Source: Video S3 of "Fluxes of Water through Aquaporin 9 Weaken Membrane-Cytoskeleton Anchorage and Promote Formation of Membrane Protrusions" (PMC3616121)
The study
The authors use live imaging of cultured cells to study the water channel aquaporin 9 (AQP9), the actin cytoskeleton and membrane protrusions such as filopodia (thin, finger-like extensions) in human HEK-293 cells.

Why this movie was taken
It tests how cells carrying the water channel respond to a small, brief, local drop in osmolarity. Two HEK-293 cells stably overexpressing GFP-AQP9 are shown side by side in greyscale; brightness reports GFP-AQP9, and no other marker is shown. Left panel ("H20 addition"): 20 µl of distilled water is added by a hand-held pipette directed towards the cell, which sits in 2 ml of medium. Right panel ("KRG addition"): the control, with 20 µl of the same calcium-containing Krebs-Ringer glucose buffer added instead, to check for effects of pipetting itself. According to the caption, white arrows mark the addition. Live confocal imaging, 0.4 s between frames; the printed clock runs from 0.0 to 24.0 s. Scale bar 10 µm.

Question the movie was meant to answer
Does the shape of the cell or its filopodia, or the distribution of GFP-AQP9, change after the addition, and does the response differ between water and buffer?

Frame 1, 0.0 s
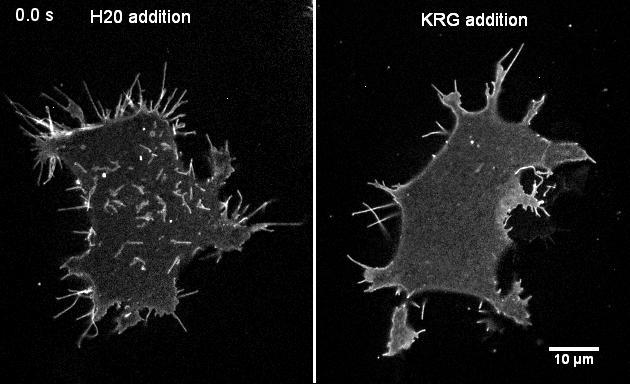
Two resting HEK-293 cells carry GFP-AQP9, a channel that lets water, and small solutes such as glycerol, cross the plasma membrane down their gradients. Actin beneath the membrane gives each cell its shape, and in filopodia bundled actin filaments hold the membrane out as thin fingers. In other work, water entering a cell in dilute medium swells it within seconds to minutes, and aquaporins speed that entry. Here 20 µl in 2 ml dilutes the bath only about 1% once mixed, so any strong osmotic stimulus must be local and brief.

No arrow is visible, so this is the baseline. GFP-AQP9 outlines both cells and their filopodia, as expected for a membrane protein; thin protrusions probably look bright because they pack much membrane into little volume. The cell due to receive water has dense filopodia around its edge and short, curved rods across its body, probably protrusions or folds on its upper or lower surface. The control cell has smooth, inward-curving edges stretched between protruding arms, suggesting tension between adhesions, with fewer filopodia and a brighter, ruffled patch on one flank. Because the cells start so differently, each is best judged against its own baseline.

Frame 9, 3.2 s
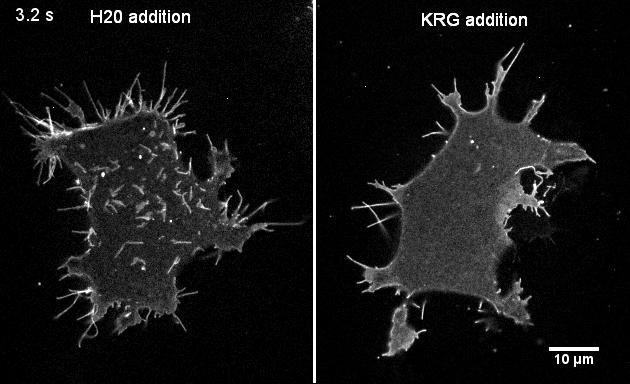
Both cells are still at rest: no arrow has appeared, and over these 3.2 s neither cell visibly swells, retracts its edge or redistributes GFP-AQP9. Water should be close to osmotic balance across both membranes, so the channels can pass water in both directions with almost no net flow and no volume change.

In the cell awaiting water, some filopodia and the short rods over its body shift or bend slightly while staying in place. This small movement fits slender protrusions with one free end, nudged by thermal motion, medium currents or actin activity at their bases, and slightly favours protrusions over fixed folds for the rods. Filopodia in other cells grow at about 0.07 µm per second (PMC6689027), so little net growth would show here. The control cell's taut edges hold still, suggesting stable adhesions, but the upper of its crossed filopodia pivots steadily by about 1 µm near its end while its neighbours barely move. Free filopodia therefore swing by about 1 µm without any addition, and a later change must exceed this to count as a response.

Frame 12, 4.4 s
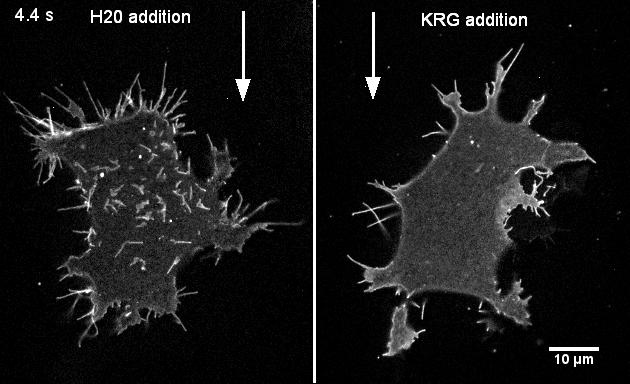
Both additions are marked at 4.4 s, and added fluid is probably already stirring the medium around the water-treated cell, although no filopodium has clearly swollen. One long filopodium near its lower corner, sharp 0.4 s earlier, bends, and its outer half blurs as if swept out of the optical section. This exceeds the baseline wobble, while most other filopodia and the cell edge stay in place. If distilled water is reaching the membrane, the solution outside becomes more dilute than the cytoplasm, and water should start flowing in through AQP9. That inflow depends on how far the surrounding medium dilutes the water before contact. Filopodia, with much membrane around little cytoplasm, should equilibrate faster than the cell body. Buffer has the same osmolarity as the bath, so its cell should feel only the flow.

The control cell gives no evidence about its response at this moment, because its panel repeats the image from 0.0 s. The apparent backward jump of one crossed filopodium is therefore not a movement.

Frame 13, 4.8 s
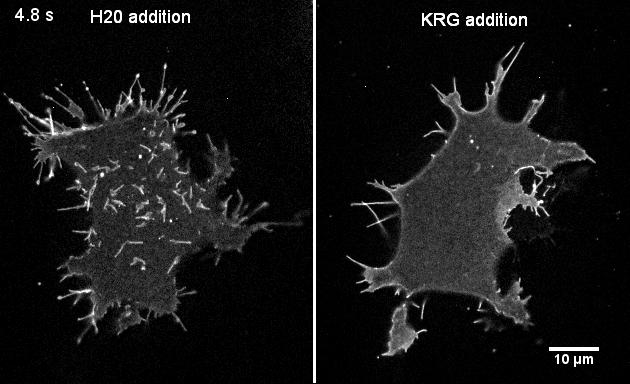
The water-treated cell's filopodia are now swelling: within one 0.4 s interval many that were slender carry GFP-AQP9-bright knobs, clearest in the dense fringe along one edge and on the side arm. Most sit at the tip, but others lie short of it. One long filopodium carries several knobs in a row, and another keeps a thin point beyond its knob. Diluted medium has probably reached the membrane, and water entering through AQP9 raises pressure in these tiny volumes. The membrane may yield wherever it is loosely held to the actin bundle, most often at the tip, though neither water flow nor actin is visible here. Beads in a row also resemble pearling, in which a thin membrane tube breaks into swellings joined by narrow necks; in axons, dilute medium enlarges such pearls without widening the connectors (PMC11706780).

The cell body has not visibly swollen, as expected of a much larger volume behind a cortex. The side arm's longest filopodium is caught in a zigzag, probably swept by flow during the scan.

The control filopodia stay slender. The upper crossed one only continues its earlier slow pivot, and a faint filopodium begins to enter focus, so flow has little visible effect yet. Near-simultaneous knobs on differently angled filopodia favour swelling over tip curling.

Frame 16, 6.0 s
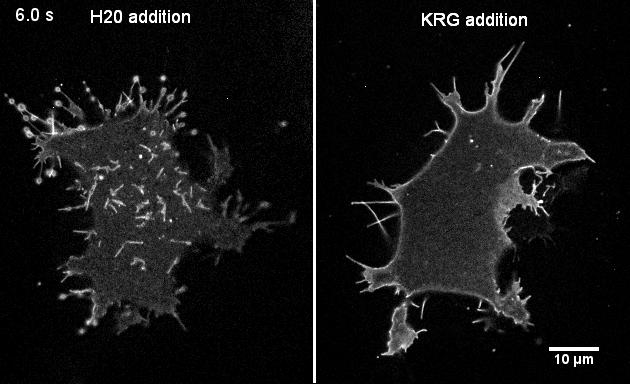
The swollen parts of the water-treated cell's filopodia have inflated into round bulbs, widening steadily over 1.2 s to roughly 1.3 µm. Many now have a GFP-AQP9-bright rim around a darker centre, which weakens tip curling or AQP9 clumping and fits membrane stretched around fluid. Such a bulb's surface rivals that of a whole slender filopodium, so membrane probably slides in from the shaft and perhaps the cell body. In support, the bulb on one tall filopodium slides about 2 µm toward the cell within 0.8 s, and filopodia at a lower corner end 2–3 µm short of their resting reach, though tilting could contribute.

Bulbs also mark the side arm and the lower edge, so the stimulus probably reaches much of the periphery. The rods over the body mostly stay slender; they may lie beneath the cell, sheltered from the dilution. The cell body has not visibly swollen; two concave margins instead sit up to about 1 µm inward, from slight rounding or a focus change that also blurs the side arm.

In the control, a straight filopodium swings into focus and the interior dims, so this cell too is being disturbed, yet no bulbs form. This favours dilution over pipetting as the cause.

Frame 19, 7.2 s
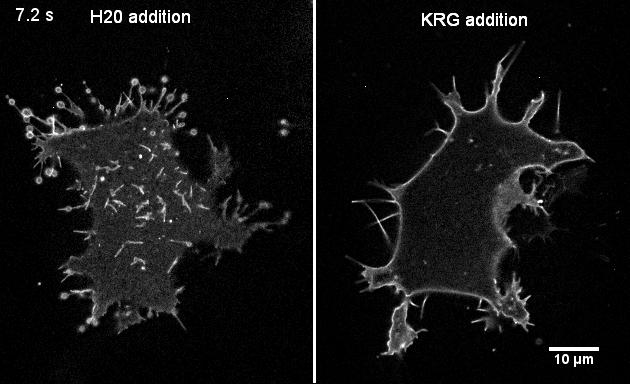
The water-treated cell's filopodial bulbs keep filling, although their widening has slowed: over 1.2 s they go from about 1.3 to 1.6 µm, while their GFP-AQP9 rims become more complete around dark centres. Because a sphere's volume rises with the cube of its width, this smaller step probably takes in as much fluid as the previous one, so slower widening does not yet show that the inward water gradient is fading. Bulbs along the lower edge also become clearer. One large bulb in the fringe slides about 1.5 µm toward the cell and meets a smaller one on its path. Such sliding fits fluid and membrane moving along a shaft rather than being fixed at the tip. Most other shafts remain thin and roughly in place, suggesting that their actin bundles still support them. The rods over the body stay slender, and the body shows no clear swelling.

The control cell forms no bulbs. Its interior falls to half its brightness while its edge stays sharp and small internal spots, perhaps vesicles, appear. This probably reflects the optical section rising off the lower membrane, perhaps from pipetting, rather than GFP-AQP9 leaving that membrane. Its outline hardly moves, so this disturbance still fails to reproduce the swelling.

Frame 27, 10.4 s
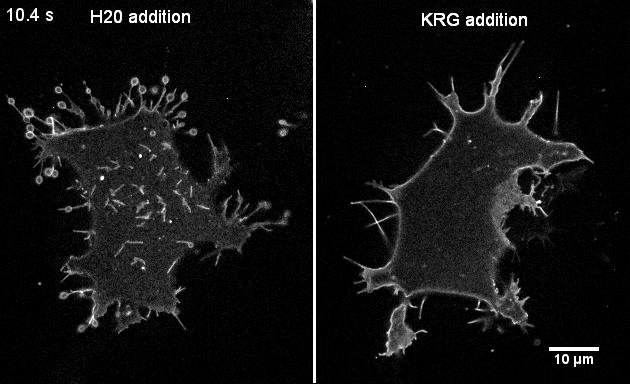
The water-treated cell's filopodial bulbs have reached a plateau. Over 3.2 s they stay round at about 1.6 µm, with clearer GFP-AQP9 rims, so the fast inflation was over within about 3 s of the addition. They do not visibly collapse either. Inflow has probably stopped because the droplet is mixing and the bulb contents are diluted, or because membrane tension or supply now resists. If the medium were already nearly isotonic, water should leave through AQP9 about as easily as it entered. The persistent bulbs therefore suggest that some local dilution remains, that cytosol and its solutes have also moved into them, or that membrane freed from actin is slow to return to the shafts. The shafts remain thin and the cell body does not expand, so visible swelling is still confined to filopodia.

The control cell still forms no bulbs. At 8.0 s it shifts bodily by about 0.4 µm within one frame and stays there, so the dish or stage was probably nudged. Its interior then brightens only partway back while its outline keeps its shape, which supports a focus shift rather than loss of GFP-AQP9 from the membrane.

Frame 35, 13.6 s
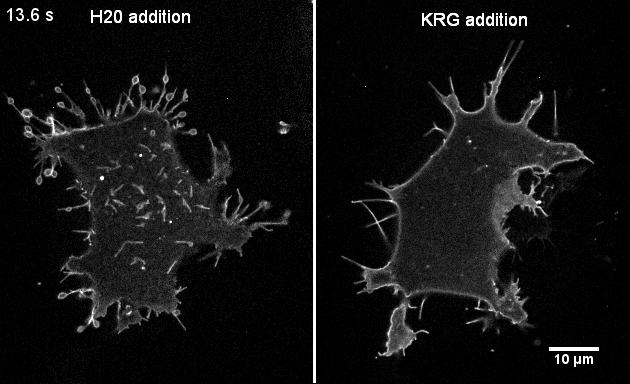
The water-treated cell's filopodial bulbs have begun to deflate. Over 3.2 s many narrow modestly and change from round to lemon- or teardrop-shaped, while their GFP-AQP9 rims remain, so the plateau was temporary. As mixing restores the outside osmolarity, water is probably leaving the dilute tips through AQP9, and the slackened membrane is drawn back along the filopodium. Recovery is slower than inflation, perhaps because it is paced by mixing and membrane return.

From about 12 s a thin point emerges beyond the bulb on the tall filopodium, regaining roughly 2 µm. That is too fast for typical actin-driven growth, so an existing bundle that was bent or tilted has probably straightened, carrying membrane outward again. This makes lasting bundle loss less likely as the reason for its earlier shortening.

The cell body and its rods hold their shape, and the control filopodia still form no bulbs. A focus shift could shrink some profiles, but not easily reshape so many bulbs while the shafts stay sharp.

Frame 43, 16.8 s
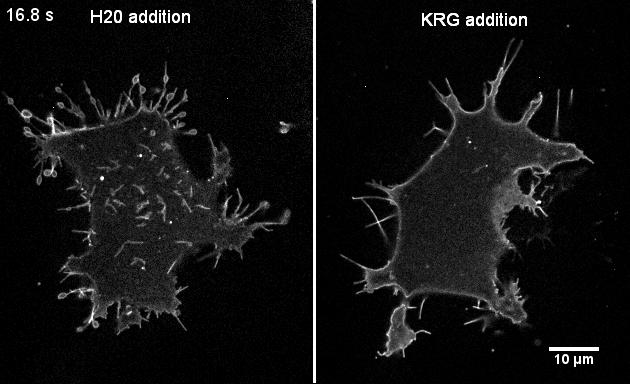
The water-treated cell's filopodial bulbs keep deflating, but slowly. Over 3.2 s many narrow further, to about 1.3 µm, into lemon or teardrop shapes, yet GFP-AQP9 still outlines a dark centre in most of them, so recovery is far from complete after more than 12 s. AQP9 should let water leave quickly, so the slow step is probably mixing of the medium, or movement of trapped cytosol and membrane back into the narrow shafts.

The tall filopodium's thin point regains its full resting reach by about 14.5 s and then stops, leaving the swelling partway along the shaft. Stopping at the old length suggests that its actin bundle was never lost. Another filopodium carries two lemon-shaped swellings in line, which fits membrane still wrapped around a continuous bundle, though actin is unseen. The cell body and the rods over it keep their shape.

In the control cell, a second straight filopodium fades into view beside the first between about 14 and 16 s, tip first and then toward its base. It probably tilts into the optical section, since growth would not reveal the tip before the shaft. The control filopodia still form no bulbs.

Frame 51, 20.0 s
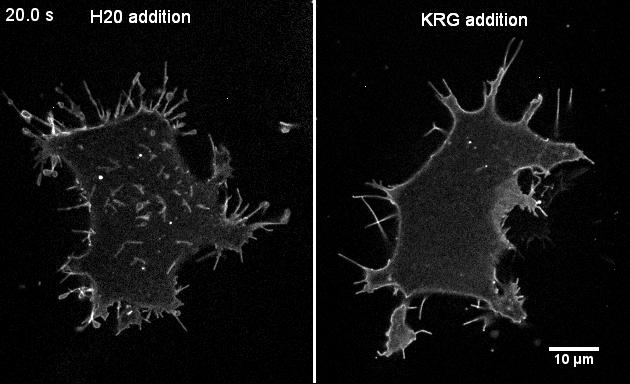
The water-treated cell's filopodia keep losing fluid, and many bulbs now look slack rather than just smaller. Over 3.2 s, several in the dense fringe narrow into slim, angular or club-like profiles whose dark centres close up, while their GFP-AQP9 edges remain. Flattened, uneven outlines fit falling internal pressure with spare membrane still in place. Fluid may therefore be leaving faster than membrane spreads back along the shaft, as water exits through AQP9, cytosol drains toward the cell, or both.

Recovery is uneven: some bulbs at the corner of the fringe, at a lower corner and on the side arm still enclose a dark centre. Those filopodia may have narrower necks or have taken in more solute, which would slow emptying.

Over the cell body, one short rod opens into a small ring with a dark centre, first clear at about 18 s. If it lies beneath the cell, dilution may have reached it late. The interior dims slightly over the same interval, so a focus shift could instead reveal a different part of it, and could exaggerate some narrowing, but not easily explain the collapsed shapes. Most shafts stay in place, the body does not expand, and the control filopodia remain bulb-free.

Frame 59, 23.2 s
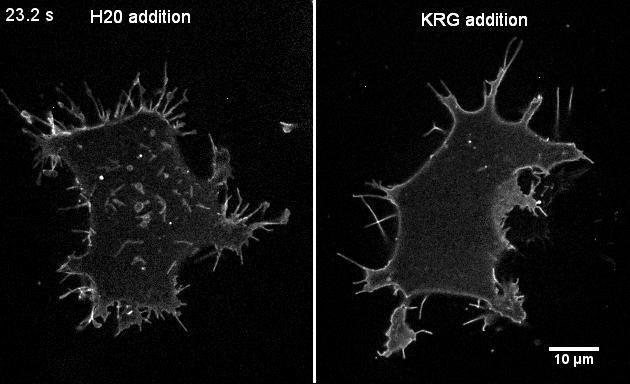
The water-treated cell's filopodia continue to empty: over 3.2 s most remaining bulbs in the fringe narrow to small, uneven thickenings, and those that lagged on the side arm lose much of their dark centre. GFP-AQP9 still marks these places, so fluid has left faster than membrane has been cleared. At least one fringe bulb and two at a lower corner stay hollow, and the lower-corner filopodia remain shorter than at rest. Nearly 19 s after the addition the peripheral response is largely, though unevenly, reversed.

Over the cell body, the ring seen earlier enlarges, and several more rods broaden or open into rings and loops with dark centres. If these protrusions lie beneath the cell, dilution may have reached them late through the narrow gap. Another recording from this study supports this: after 8 s of water from a micropipette, similar rings spread over the body as peripheral bulbs collapse, but a 1 s release produces no such spread. The interior keeps dimming, however, so a focus shift could expose different parts of them, and delayed swelling remains a guess.

The control cell keeps its outline and slender filopodia, which further ties bulb formation to dilution rather than pipetting.

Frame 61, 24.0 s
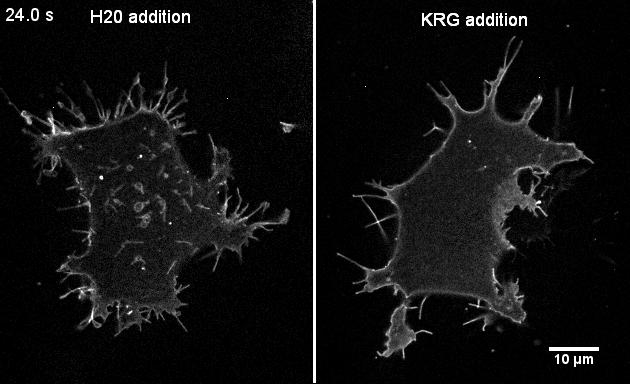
The water-treated cell changes little in this last 0.8 s, so it ends closer to its resting shape but not fully recovered. Small GFP-AQP9-marked thickenings remain on several fringe and side-arm filopodia, hollow bulbs persist on shortened filopodia at a lower corner, and rings and loops persist over the body. Most of the extra fluid has apparently left the peripheral filopodia, while the leftover membrane is cleared more slowly.

In the control cell, one of the two straight filopodia fades along its whole length within 0.8 s while its neighbour stays visible. It has probably tilted out of the optical section, because retraction would shorten it from the tip. No bulbs have formed.

Over the movie, brief dilution inflated parts of the filopodia within seconds, and most emptied over roughly 10–15 s, without visible swelling of the cell body. The buffer cell also shifted, changed focus and had filopodia tilt into view, without inflating them. This ties swelling to dilution, but with one cell per condition and none lacking GFP-AQP9, the channel's contribution remains inferred.

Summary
In resting cells, water is near osmotic balance across a membrane carrying GFP-AQP9, and actin bundles probably hold that membrane out as filopodia. Before the additions, neither cell changes beyond filopodial wobble, which reaches about 1 µm in the control. At 4.4 s, when both additions are marked, one filopodium of the water-treated cell is probably swept aside by flow; the control panel repeats its first image there and shows nothing new. By 4.8 s, many filopodia of the water-treated cell carry knobs, mostly at the tip but also along the shaft. By 6.0 s these are bulbs about 1.3 µm wide, many with a GFP-AQP9 rim around a darker centre. Water probably enters down a brief local gradient and inflates membrane that is loosely held to actin, while the shafts between stay thin. Bulbs reach about 1.6 µm by 7.2 s and hold that width to 10.4 s. By 13.6 s they narrow and become lemon-shaped, probably as mixing restores outside osmolarity and fluid leaves. At 20–24 s most are slack remnants, so emptying is much slower than inflation, and a few at a lower corner stay hollow. The cell body never visibly swells, although small rods over it open into rings from about 18 s. In the control cell, focus and position shift and filopodia tilt into view, but none forms a bulb.

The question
Yes: filopodial shape changes after water but not after buffer, and the movie shows this clearly for these two cells. The 4.8 and 10.4 s frames show bulbs forming only in the water-treated cell, and 16.8 and 24.0 s show partial recovery. Neither cell body expands; two concave margins of the water-treated cell draw in by up to about 1 µm and largely return, but focus may contribute. GFP-AQP9 comes to outline the bulbs, but this may simply follow the membrane; real enrichment was not measured. The control argues against pipetting as the cause. It was certainly disturbed, but the movie does not show how strongly buffer flowed over it. The role of AQP9 is unanswered, because no cell lacking it is shown. Overall, the question is answered clearly for filopodial shape, partly for GFP-AQP9 distribution.

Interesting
First, several bulbs sit along a shaft rather than at its tip, some in a row, and become lemon-shaped (16.8 s), while one tall filopodium returns to its original length. Membrane may be pearling and sliding around an intact actin bundle; in axons, dilute medium enlarges membrane pearls (PMC11706780). I am sure of the shape, less of the cause. Imaging AQP9 with an actin marker and a separate membrane dye would test it and show whether AQP9 is enriched.

Second, rods over the cell body become rings and loops between about 18 and 24 s, while peripheral bulbs empty. Another recording from this study shows the same late rings after a longer release of water, but not after a 1 s release, which favours delayed swelling of protrusions beneath the cell. Focus changes remain possible. Fast z-stacks with an extracellular dye in the added water would separate these.

Third, a control filopodium at a lower corner extends steadily by about 1.4 µm between 8 and 24 s, roughly 0.09 µm per second. That is close to actin-driven growth elsewhere, about 0.07 µm per second (PMC6689027), and perhaps spontaneous, but tilting into the optical section could mimic it, so confidence is low. Volume imaging before and after buffer, with and without an actin polymerisation inhibitor, would tell.

